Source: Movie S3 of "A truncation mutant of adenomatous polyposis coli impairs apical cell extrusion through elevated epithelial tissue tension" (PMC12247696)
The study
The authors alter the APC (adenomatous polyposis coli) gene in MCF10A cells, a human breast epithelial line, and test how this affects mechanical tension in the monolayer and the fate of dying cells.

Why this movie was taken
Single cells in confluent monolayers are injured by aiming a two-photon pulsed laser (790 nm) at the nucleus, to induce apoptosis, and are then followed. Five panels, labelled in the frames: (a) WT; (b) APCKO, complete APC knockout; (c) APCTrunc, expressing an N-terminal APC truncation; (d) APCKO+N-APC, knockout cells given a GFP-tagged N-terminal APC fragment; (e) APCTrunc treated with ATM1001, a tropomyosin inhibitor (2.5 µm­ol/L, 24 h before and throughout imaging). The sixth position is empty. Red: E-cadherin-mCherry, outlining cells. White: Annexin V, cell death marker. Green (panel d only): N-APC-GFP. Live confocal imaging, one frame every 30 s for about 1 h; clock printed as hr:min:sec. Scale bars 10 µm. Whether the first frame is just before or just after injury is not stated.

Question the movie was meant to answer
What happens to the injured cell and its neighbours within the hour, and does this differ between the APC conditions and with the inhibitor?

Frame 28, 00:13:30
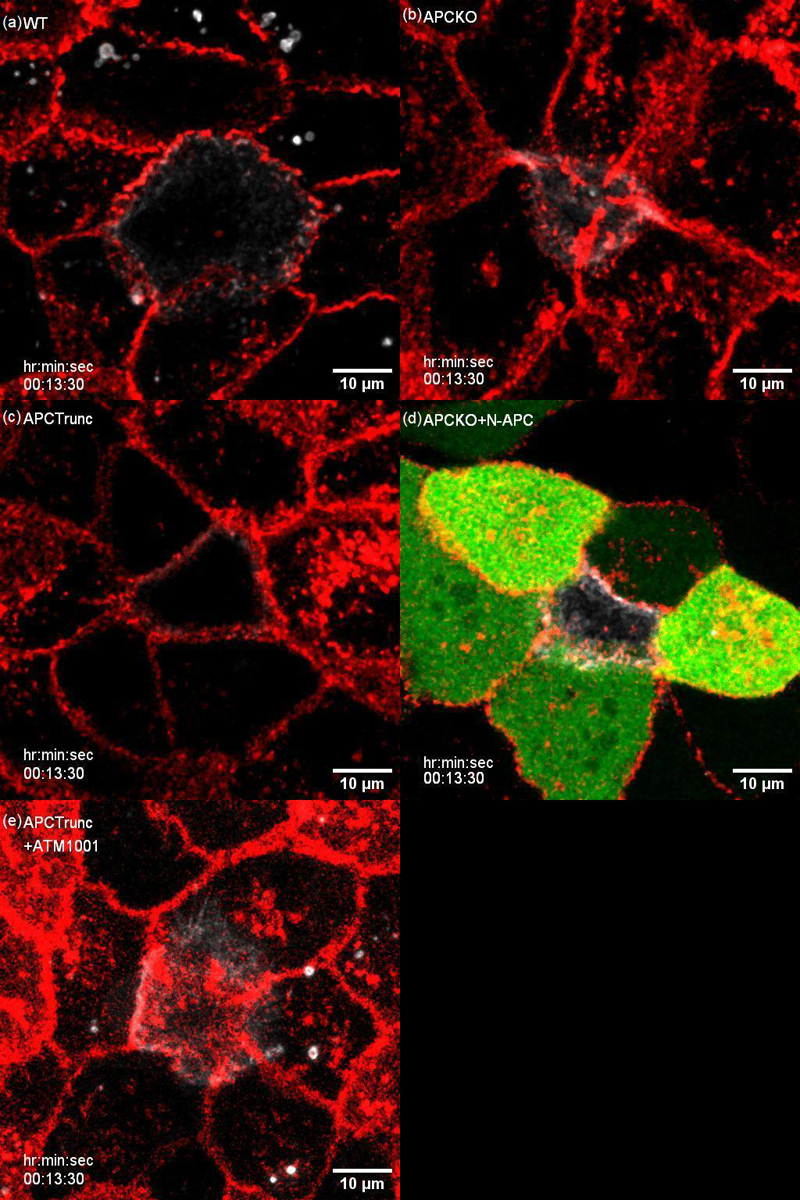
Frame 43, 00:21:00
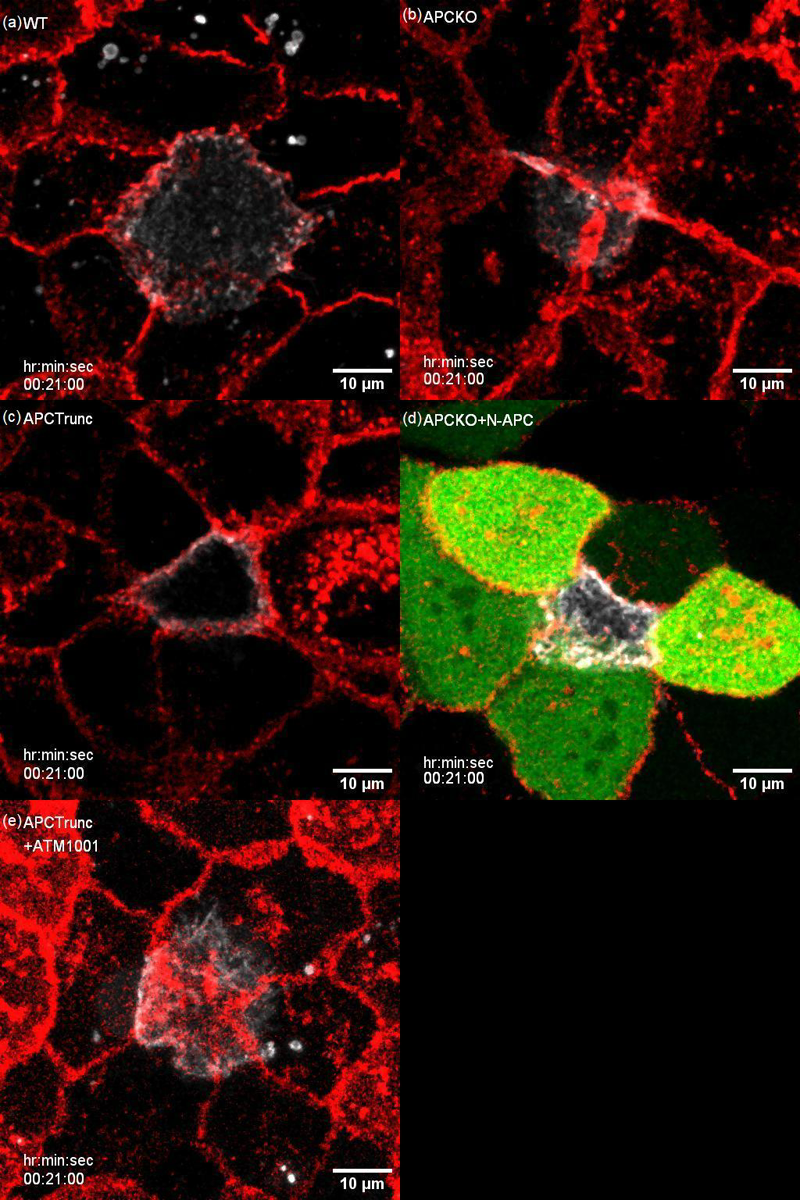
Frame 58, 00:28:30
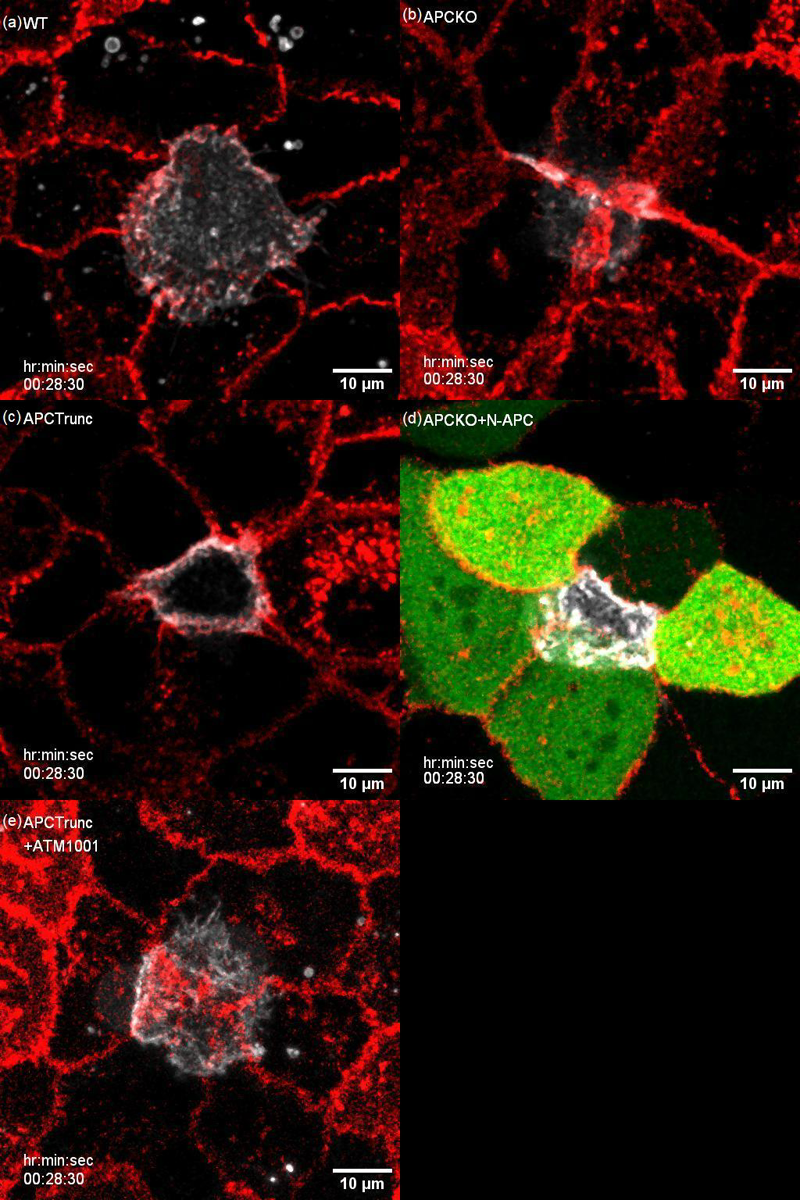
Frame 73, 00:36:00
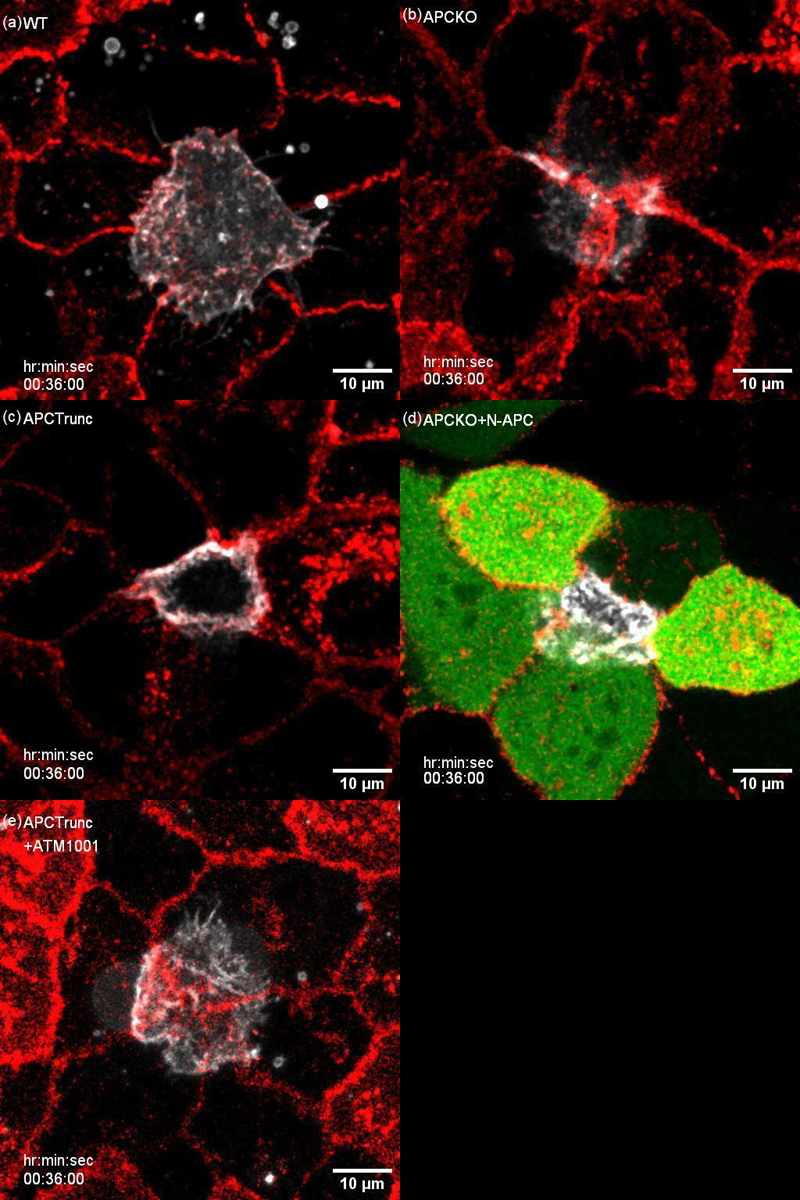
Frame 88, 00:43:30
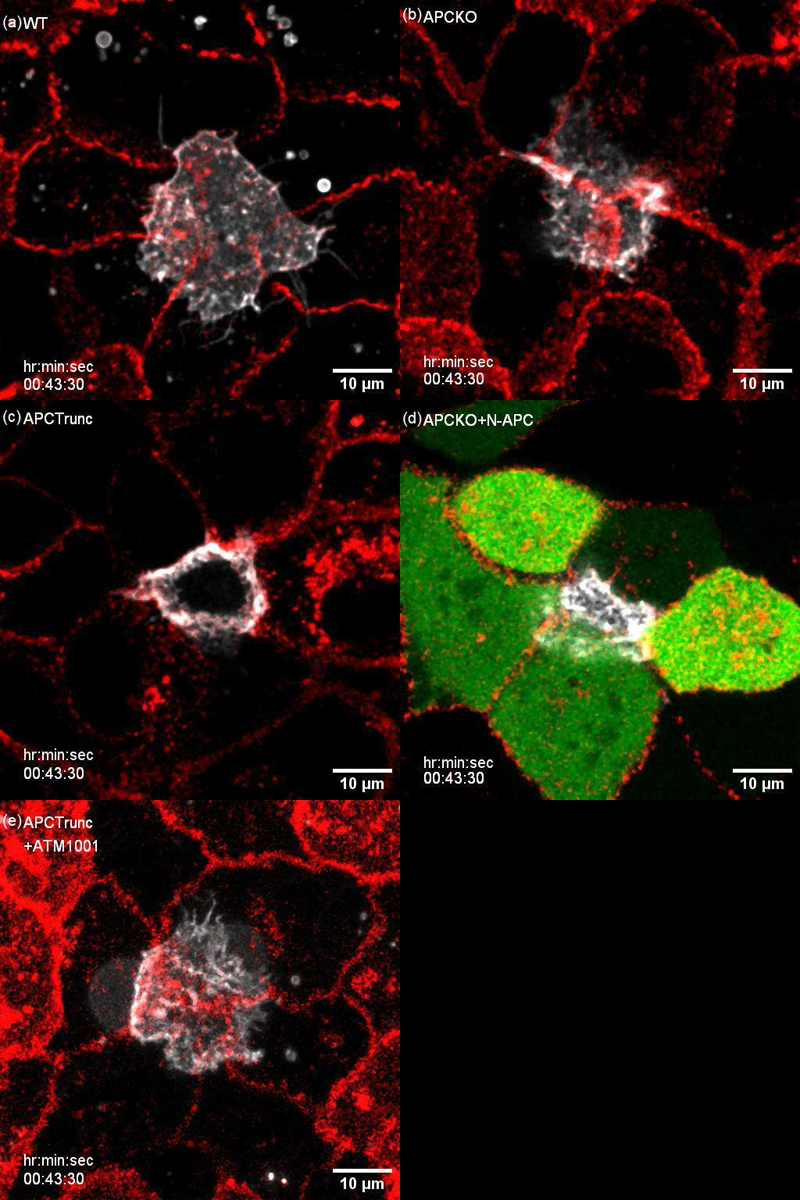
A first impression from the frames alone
With the tropomyosin inhibitor, the APCTrunc ring is replaced by neighbour borders converging inside the corpse. Frames: the target's E-cadherin outline blurs by about 13 min, and neighbour borders then run into the Annexin V footprint and meet near its middle; untreated APCTrunc shows neither. Inference: tropomyosin-bound actin may stabilise the ring and keep neighbours out in APCTrunc cells, so the inhibitor moves the response towards that of WT and APCKO. Continuity of the new borders is unproven, because E-cadherin dims and stays scattered on one side.

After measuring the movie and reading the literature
Drug lets neighbours close beneath a dying cell
In cells with truncated APC, the one filmed cell given a tropomyosin-blocking drug had its gap closed by neighbours after laser killing, while the one untreated cell stayed in an open ring, which the authors themselves report as rescued apical extrusion.

A dying epithelial cell is normally squeezed out while its neighbours extend beneath it and seal the gap. The question is whether the inhibitor-treated APC-truncated cell shows anything beyond this. The evidence here is one treated and one untreated cell; no vehicle control, actin label or drug-treated tension assay was available, so cause cannot be tested.

The observation holds. In the treated cell the E-cadherin outline blurs by 8-10 min, and neighbour borders then run into its former territory and meet near the middle. Outline signal falls from 139 to 46 by frame 42 while the interior rises from 51 to 92; later both fade. Inside the moving Annexin V footprint, E-cadherin becomes stronger at the centre than at the edge in all three panels the paper presents as extruding (2.2, 2.6 and 3.1 at the end) and in neither retained one (0.05 and 0.70), at three thresholds. The untreated cell keeps an open ring whose lumen shrinks from 246 to 78 µm².

Some measurements went the other way. A fixed-outline ratio and a ridge count also rise late in the untreated cell, because its ring moves inwards. The left of the treated cell stays diffuse. Timing does not match wild type: the treated cell crosses over at about 11.5 min, the knockout at about 20, the wild-type movie cell only at 40-50. Annexin V also appears later in the untreated cell, perhaps from unequal injury.

The paper already reports this. Figure 3a shows this same treated cell with an arrow on the meeting point, labelled closure of the layer. Figure 3b shows E-cadherin beneath Annexin V in side view, and Figure 3c gives restored extrusion against under 20% untreated, from three experiments each. Closure beneath the corpse is the authors' scoring rule. So the borders lie beneath the corpse, not inside it. One detail: the wild-type cell in Figure 3a is not the movie's, and it closes by 25 min.

The mechanism stays open. The authors infer lower junctional contractility; the reader proposes that tropomyosin-bound actin stabilises the ring. In MDCK cells, inhibiting myosin II or formin sped basal sealing yet reduced extrusion success, so a local switch is conceivable but untested.

Without drug, organoids in Movie S4 repeat the filled-versus-ring contrast, one cell each. The finding is real, and it is the paper's own stated result; its added interest is low.

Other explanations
1. Ring-specific stabilisation by tropomyosin-bound actin, rather than lower tissue tension. For: c keeps a shrinking ring, e forms none; e closes fast. Against: nothing labels actin or tropomyosin; the authors' etoposide data fit general tension too. Not separable; about 0.15-0.2.
2. Different focal level in e and c. For: single sections, unequal baselines. Against: published side views show a real depth difference. May exaggerate the contrast; about 0.1 as main cause.
3. Cell-to-cell variation or unequal laser damage. For: n=1 each; Annexin V is over threshold in e by f18 but in c only by f34-42; two WT cells close at very different times; a third of WT cells fail. Against: group rates in Fig 3c. About 0.15 for this pair's fate; likely for timing.
4. Bleaching or Annexin bleed-through drawing false borders. Against: core signal rises after Annexin V is subtracted. Under 0.03.

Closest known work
PMC12247696 (opened), the source paper: same cell, same convergence marked by an arrow, same drug effect quantified. Left as new: only the untested ring-stabilising mechanism and closure timing in single cells.
PMC7810754 (opened in passages): MDCK laser-induced extrusion; basal lamellipodia seal beneath the dying cell within 30 min before apical closure; myosin II or formin inhibitors increased lamellipodia and sped basal closure. Differs: no APC mutation or tropomyosin drug, and those inhibitors lowered extrusion success whereas ATM1001 raised it.
Mann et al. 2024: not found by search, not opened; known only from the source paper's citation for raised tension blocking extrusion and for ATM1001.
PMC5854615 and PMC7349681: listings only, not opened; ATM1001 in glucose metabolism, and an extrusion review.

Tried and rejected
Bleaching, drift and repeated frames as the cause. Annexin V bleed into red (subtracted). Fixed-outline ratio and ridge count as discriminators: both are confounded late in c by its shrinking ring, so replaced by the moving-footprint test. Automatic outlines: wrong cell in a, partial cell in e. Claim that the drug makes timing WT-like: rejected. Movie S1 not opened: its caption is phase contrast with a ROCK inhibitor. Three searches for earlier ATM1001-extrusion work returned only the source paper as a match.

